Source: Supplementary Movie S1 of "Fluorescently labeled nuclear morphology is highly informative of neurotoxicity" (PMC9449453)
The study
The authors grow primary cortical neurons from embryonic mice, transfect them with fluorescent reporters, expose them to toxic conditions such as 0.05 mM glutamate, follow single cells by automated time-lapse microscopy, and train neural networks to classify cells as live or dead from images.

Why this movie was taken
It follows a neuron expressing the nuclear-targeted death indicator GC150-NLS-P2A-mApple-NLS (neuron-specific hSyn1 promoter). GC150-NLS (green) is a calcium-based sensor designed to signal when calcium reaches a level at which the cell is irreversibly committed to die. mApple-NLS (red) is a nuclear-targeted morphology marker. Three stacked panels show the same field: top, green and red overlay; middle, mApple-NLS alone at low contrast; bottom, mApple-NLS alone at high contrast. Images were taken every 8 h. Scale bar 10 µm. The caption does not state the treatment; glutamate is likely but not certain.

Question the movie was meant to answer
Do the GC150-NLS signal and the amount, shape and distribution of mApple-NLS change over time in the neuron, and if so when and where?

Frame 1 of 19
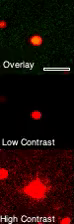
A mouse cortical neuron is making two separate nuclear proteins from one neuron-specific transcript, because the P2A sequence splits GC150-NLS from mApple-NLS during translation. Each carries a localisation signal that importins use to pull it through the nuclear pores, so holding them in the nucleus takes an intact envelope and working, energy-dependent transport. A healthy neuron keeps free calcium near 100 nM with plasma-membrane pumps and exchangers, the ER and mitochondria. GC150 should brighten strongly only when that control fails, for instance if glutamate overdrives NMDA receptors, though the treatment here is not stated. The experiment asks whether such a calcium rise occurs and whether it accompanies a change in the nucleus or loss of mApple.

For now the neuron looks structurally intact. mApple is concentrated in one compact, rounded nucleus, and high contrast reveals a fainter, wider soma tapering into a short process, probably a dendrite, filled by a small pool of mApple outside the nucleus. Some GC150 signal already overlaps the nucleus, more than in the neighbouring labelled cell. This could be basal fluorescence from high expression, channel bleed-through or an early calcium rise; one time point cannot separate these, so it does not establish commitment to death.

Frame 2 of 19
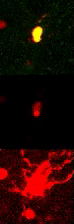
Within this 8 h interval the neuron has probably lost control of its calcium and stopped confining its reporters to the nucleus. GC150 has brightened sharply, about fivefold in total signal before display saturation, but not in the labelled neighbour, so a field-wide imaging change is unlikely, and the rise fits the sensor's threshold for committed death. The GC150 signal fills the soma as well as the nuclear spot, so sensor as well as mApple has probably left the nucleus.

mApple now extends from a still-bright nuclear spot into the soma and what is probably a main dendrite, and at high contrast it fills branching neurites that were undetectable before. The brightest nuclear area has shrunk to less than half, which fits a condensing nucleus, a nucleus being drained of protein, or both. A protein this small (about 27 kDa) can diffuse through nuclear pores, so failed import after ATP loss or Ran-gradient collapse could release it. Calpain, which cuts pore proteins and lamins when calcium floods neurons [PMC5206745], could also open the envelope. Extra expression alone would not shrink the nuclear spot.

The filled processes suggest the plasma membrane still retains much of the protein. Calcium rise and leakage fall within one interval, so their order is unresolved.

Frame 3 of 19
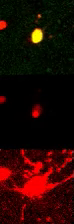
The neuron now appears to be dismantling its dendrites while its cell body still holds together. The thick process that ran out of the soma at frame 2 has shortened, leaving an mApple-filled swelling apparently separated from the cell body, and several branches have become rows of beads. Some gaps may be thin bridges too dim to detect, so severing is not proven. In excitotoxic neurons, sodium and water entry swells dendrites into varicosities, while calcium-activated calpain cuts spectrin and MAP2 and weakens the cytoskeleton; a similar process is probable here.

GC150 is again bright in this neuron, which fits lasting calcium failure better than a brief spike, though 8 h sampling could miss a recovery between images. The neighbour's nuclear mApple appears to rise about threefold while its GC150 stays low, so that cell is probably alive and still making and importing reporter, although it lies at the field edge. The dying soma has become rounder without clearly shrinking, as its extension into the dendrite is lost, and mApple still forms a bright spot beside a dimmer pool. The soma membrane has therefore not released most of its protein, and gross rupture is unlikely so far.

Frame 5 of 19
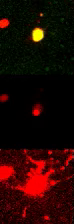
The neuron is still losing its neurites, but far more slowly than in its initial collapse. Over these 16 h the long process on the side away from the labelled neighbour, still a continuous taper at frame 3, first develops a swelling near the soma and then fades beyond it, leaving a bead and faint fragments. That order fits local swelling followed by breakdown or emptying of the distal neurite, probably with calpain-weakened cytoskeleton, although thinning below detection would look similar.

The thick dendrite's swelling is now joined to the soma by mApple signal, so the apparent separation at frame 3 was probably a dim or out-of-focus neck, not a cut.

GC150 stays bright here and low in the neighbour, which strengthens the case for lasting calcium failure, though display saturation could hide moderate changes. The bright mApple spot and dimmer pool hardly change. The soma either keeps a membrane barrier or holds trapped, aggregated protein in a corpse; retention alone does not show that it is alive.

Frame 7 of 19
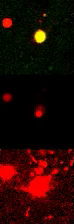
The dying neuron is now breaking its remaining proximal dendrites into separate pieces. The thick dendrite was still joined to the soma at frame 5. Its neck narrows first, and then mApple separates into rounded bodies, while the branch beside it leaves a detached-looking blob. Membrane tension probably pinches these tubes into spheres once calpain has weakened spectrin and microtubules, although very thin bridges could remain undetected. The pieces stay bright, so they are probably resealed or hold trapped protein. By contrast, the bead on the side away from the neighbour fades where it lies, which favours leakage or proteolysis over retraction.

The outer dendritic swelling also carries GC150 signal, as it has since frame 3, so sensor that left the nucleus probably reached the dendrite and still sits in high calcium there; autofluorescent debris is an alternative.

The soma, its bright mApple spot and its taper toward the neighbour barely change, and GC150 stays high, so neurite breakdown is outpacing loss of the cell body. The neighbour keeps a compact, mApple-filled nucleus with low GC150.

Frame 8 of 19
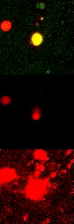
The neuron is clearing what remains of its finest processes, while its cell body persists almost unchanged. Over these 8 h a thin neurite fragment beyond the thick dendrite is lost, leaving at most specks, the taper toward the neighbour largely fades, and the blob on the side branch becomes rounder. Thin fragments probably lose mApple fastest because they hold little protein and expose much membrane; proteolysis or detachment could look the same.

The thick dendrite's pieces are smaller, but the nearest again touches the soma signal, so the complete separation suggested at frame 7 is uncertain. GC150 and the soma's bright mApple spot with its dimmer pool hardly change, while the neighbour still has low GC150.

A granular, cell-sized body now lies beyond the dendrite, with GC150-channel signal and only weak mApple. Its appearance within one interval and its channel balance suggest a drifting autofluorescent corpse or debris-laden phagocyte, probably not a fragment of this neuron; its identity is unproven. It settles beside where the thin fragment was lost, so it may have dislodged or taken up that piece, though no uptake is seen.

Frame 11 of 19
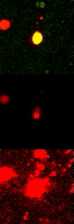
The dead or dying neuron has nearly stopped changing: most remodelling in these 24 h falls in the first 8 h, and then the remains largely hold their shape. In that step the soma's GC150-filled outline shrinks by about 15%, a stub on the soma becomes a separate bead, the link between the soma and the nearest piece of thick dendrite dims, and the last faint taper toward the neighbour disappears. That link brightens again by frame 11 to about its frame 8 level, so the dimming does not show that the dendrite has been severed; a thin neck moving through focus or glare from the soma would look the same.

This plateau suggests a corpse that has spent its ATP and whose proteases have little accessible substrate left. GC150 stays high, and the bright mApple spot with its dimmer pool persists, probably as trapped or aggregated protein; mApple's resistance to degradation would help. The outer dendritic bead loses roughly two thirds of its GC150 signal while keeping nearly all its mApple. Simple leakage should release the smaller mApple at least as readily, so proteolysis, quenching or calcium loss in that bead is more likely.

The granular body has stayed put, so it is attached rather than drifting, and it has not visibly engulfed the fragments. The neighbour still keeps a compact nucleus with low GC150.

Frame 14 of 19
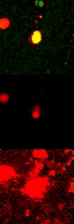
The neuron's remains change little over another 24 h: the soma keeps its bright mApple spot, dimmer pool and strong GC150 signal, with no steady loss, though display saturation could hide a slow one. An actively dying cell should keep fragmenting or leaking, so this favours a stable corpse with trapped or cross-linked protein, although no membrane-integrity dye confirms it. Fluorescent debris commonly persists for days after neurons die in culture [PMC8421388]. Persistent GC150 across the whole soma probably means that its interior sits in calcium equilibrated with the medium, rather than still receiving calcium signals.

The dendritic beads and side-branch blob also persist. Faint mApple nearly bridges the soma and thick-dendrite remnant, a little more strongly than at frame 11; a surviving neck, blur or glare from the soma would each explain it. The outer bead still shows some GC150, so its earlier loss has not clearly progressed. A weak mApple fringe on the soma's neighbour-facing side becomes slightly more irregular, perhaps a small bleb or leakage.

The neighbour still confines mApple to a rounded nucleus with low GC150, and the granular body has not visibly cleared the debris.

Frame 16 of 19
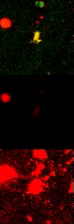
The corpse is now losing proteins it had held for days, in two steps, sensor first and mApple second. In the first 8 h GC150 falls by about half and contracts from the whole soma to a narrow, ragged strip, lower over the bright mApple spot, which itself persists. The outer dendritic bead loses its remaining detectable GC150 in the same step while keeping mApple. In the next 8 h it is mApple that goes: the spot almost vanishes, the dimmer pool fades too, and somatic mApple falls by more than two thirds, while the GC150 strip scarcely changes. The neighbour's nucleus brightens during that second step, so neither dimmer illumination nor general bleaching explains it.

Falling GC150 here probably means lost or quenched sensor, not recovered calcium control. Leakage should favour the smaller mApple, so this order points to damage selective for the sensor, whose calmodulin-containing, permuted fluorophore may be more vulnerable to proteolysis or acid. Acidification by an engulfing glial cell is possible, but no phagocyte is seen around the soma. The later abrupt mApple loss fits rupture of a remaining barrier or detachment of the nuclear remnant; slow proteolysis fits less well. The strip may be cross-linked protein, perhaps with autofluorescence.

The dendritic beads keep mApple longer than the spot, so they are probably separately sealed or trapped. A clear gap now separates them from the soma.

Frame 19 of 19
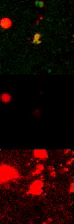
The corpse is now a loosely attached scrap that loses its remaining protein slowly, unlike the abrupt mApple loss before frame 16. In the first 8 h the remnant shifts away from the dendritic beads by more than half the width of the original nucleus, then moves partly back and changes outline, while the beads and neighbour hold position. It is therefore no longer firmly tied to the dendrite remains. Medium movement probably rocks it, and such weak anchorage makes earlier detachment of the nuclear remnant more plausible, without excluding rupture.

GC150 and the weak mApple signal hold through that shift, then fall by roughly a third to two fifths over the last 16 h, probably through slow proteolysis or shedding of cross-linked residue. The granular body's GC150-channel signal falls by about a third over the same period and the neighbour dims by about a tenth, so part of that fall may be imaging. The side-branch fragments nearest the soma largely disappear by frame 18, whereas the thick-dendrite beads persist, dimmer, with mApple but no clear GC150.

The neighbour still confines mApple to a round nucleus with low GC150. Thus calcium failure and mApple escape came within the first 8 h, but the corpse outlasted them by days.

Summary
The neuron makes GC150-NLS and mApple-NLS from one transcript and imports both into its nucleus, so GC150 reports calcium while mApple location reports nuclear confinement. At 0 h (frame 1) mApple fills a compact nucleus, with a faint pool in the soma. By 8 h (frame 2) GC150 has risen sharply, both reporters have spread into the soma, mApple fills the neurites, and the bright nuclear area has shrunk to less than half, probably through failed import or damaged pores, with possible condensation. From 16 to 56 h (frames 3–8) the neurites bead, fragment and fade, probably as calpain weakens their cytoskeleton. The soma keeps a bright mApple spot beside a dimmer pool and changes little until 104 h (frame 14), which fits a corpse holding trapped protein. GC150 falls by about half by 112 h (frame 15), and the mApple spot nearly vanishes by 120 h (frame 16). A loosely attached, fading remnant is left at 144 h (frame 19). The neighbour keeps low GC150 and nuclear mApple throughout, and its mApple increases early, so the failure is not shared by every labelled cell in the field.

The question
Yes: both signals change, and the movie answers this clearly for one neuron. GC150 rises between frames 1 and 2, stays high over the soma through frame 14, falls between frames 14 and 15, holds as a ragged strip to frame 17, then fades. mApple escapes the nucleus into soma and neurites by frame 2, becomes beaded from frame 3, and keeps a bright somatic spot until it collapses between frames 15 and 16. By frame 19 only weak remnant and dendritic-bead signals remain. The answer is partial on mechanism: 8 h sampling cannot order calcium rise and leakage, GC150 and the mApple spot are display-saturated for most of the movie, and there is no independent death marker or stated treatment.

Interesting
First, the corpse loses GC150 about 8 h before its bright mApple spot, and the outer dendritic bead also loses GC150, mostly between frames 8 and 11 and then by frame 15, while keeping mApple. Leakage should favour the smaller mApple, so the permuted sensor may be more sensitive to proteolysis or acid, and low GC150 late in death need not mean recovery. In glutamate-killed rat cortical neurons a different sensor pair, RGEDI and EGFP, decayed equally with half-lives near 20 h [PMC8421388], so this may be particular to GC150 or to this corpse. I am fairly sure of the order, unsure of the cause. Immunostaining both proteins, with protease inhibitors or pH clamping, would test it.

Second, mApple stays concentrated in one somatic spot for roughly four days after it first escapes. Part of it may be bound to condensed chromatin or cross-linked. Confidence is moderate that a pool is retained, low on its identity. FRAP plus DNA and lamin staining would separate free from trapped protein.

Third, thick-dendrite beads outlast most somatic mApple, while most thin neurites vanish early. Beads may reseal as separate compartments. Confidence is moderate for persistence, low for sealing. A membrane-impermeant dye, bead photobleaching and faster imaging would test this.

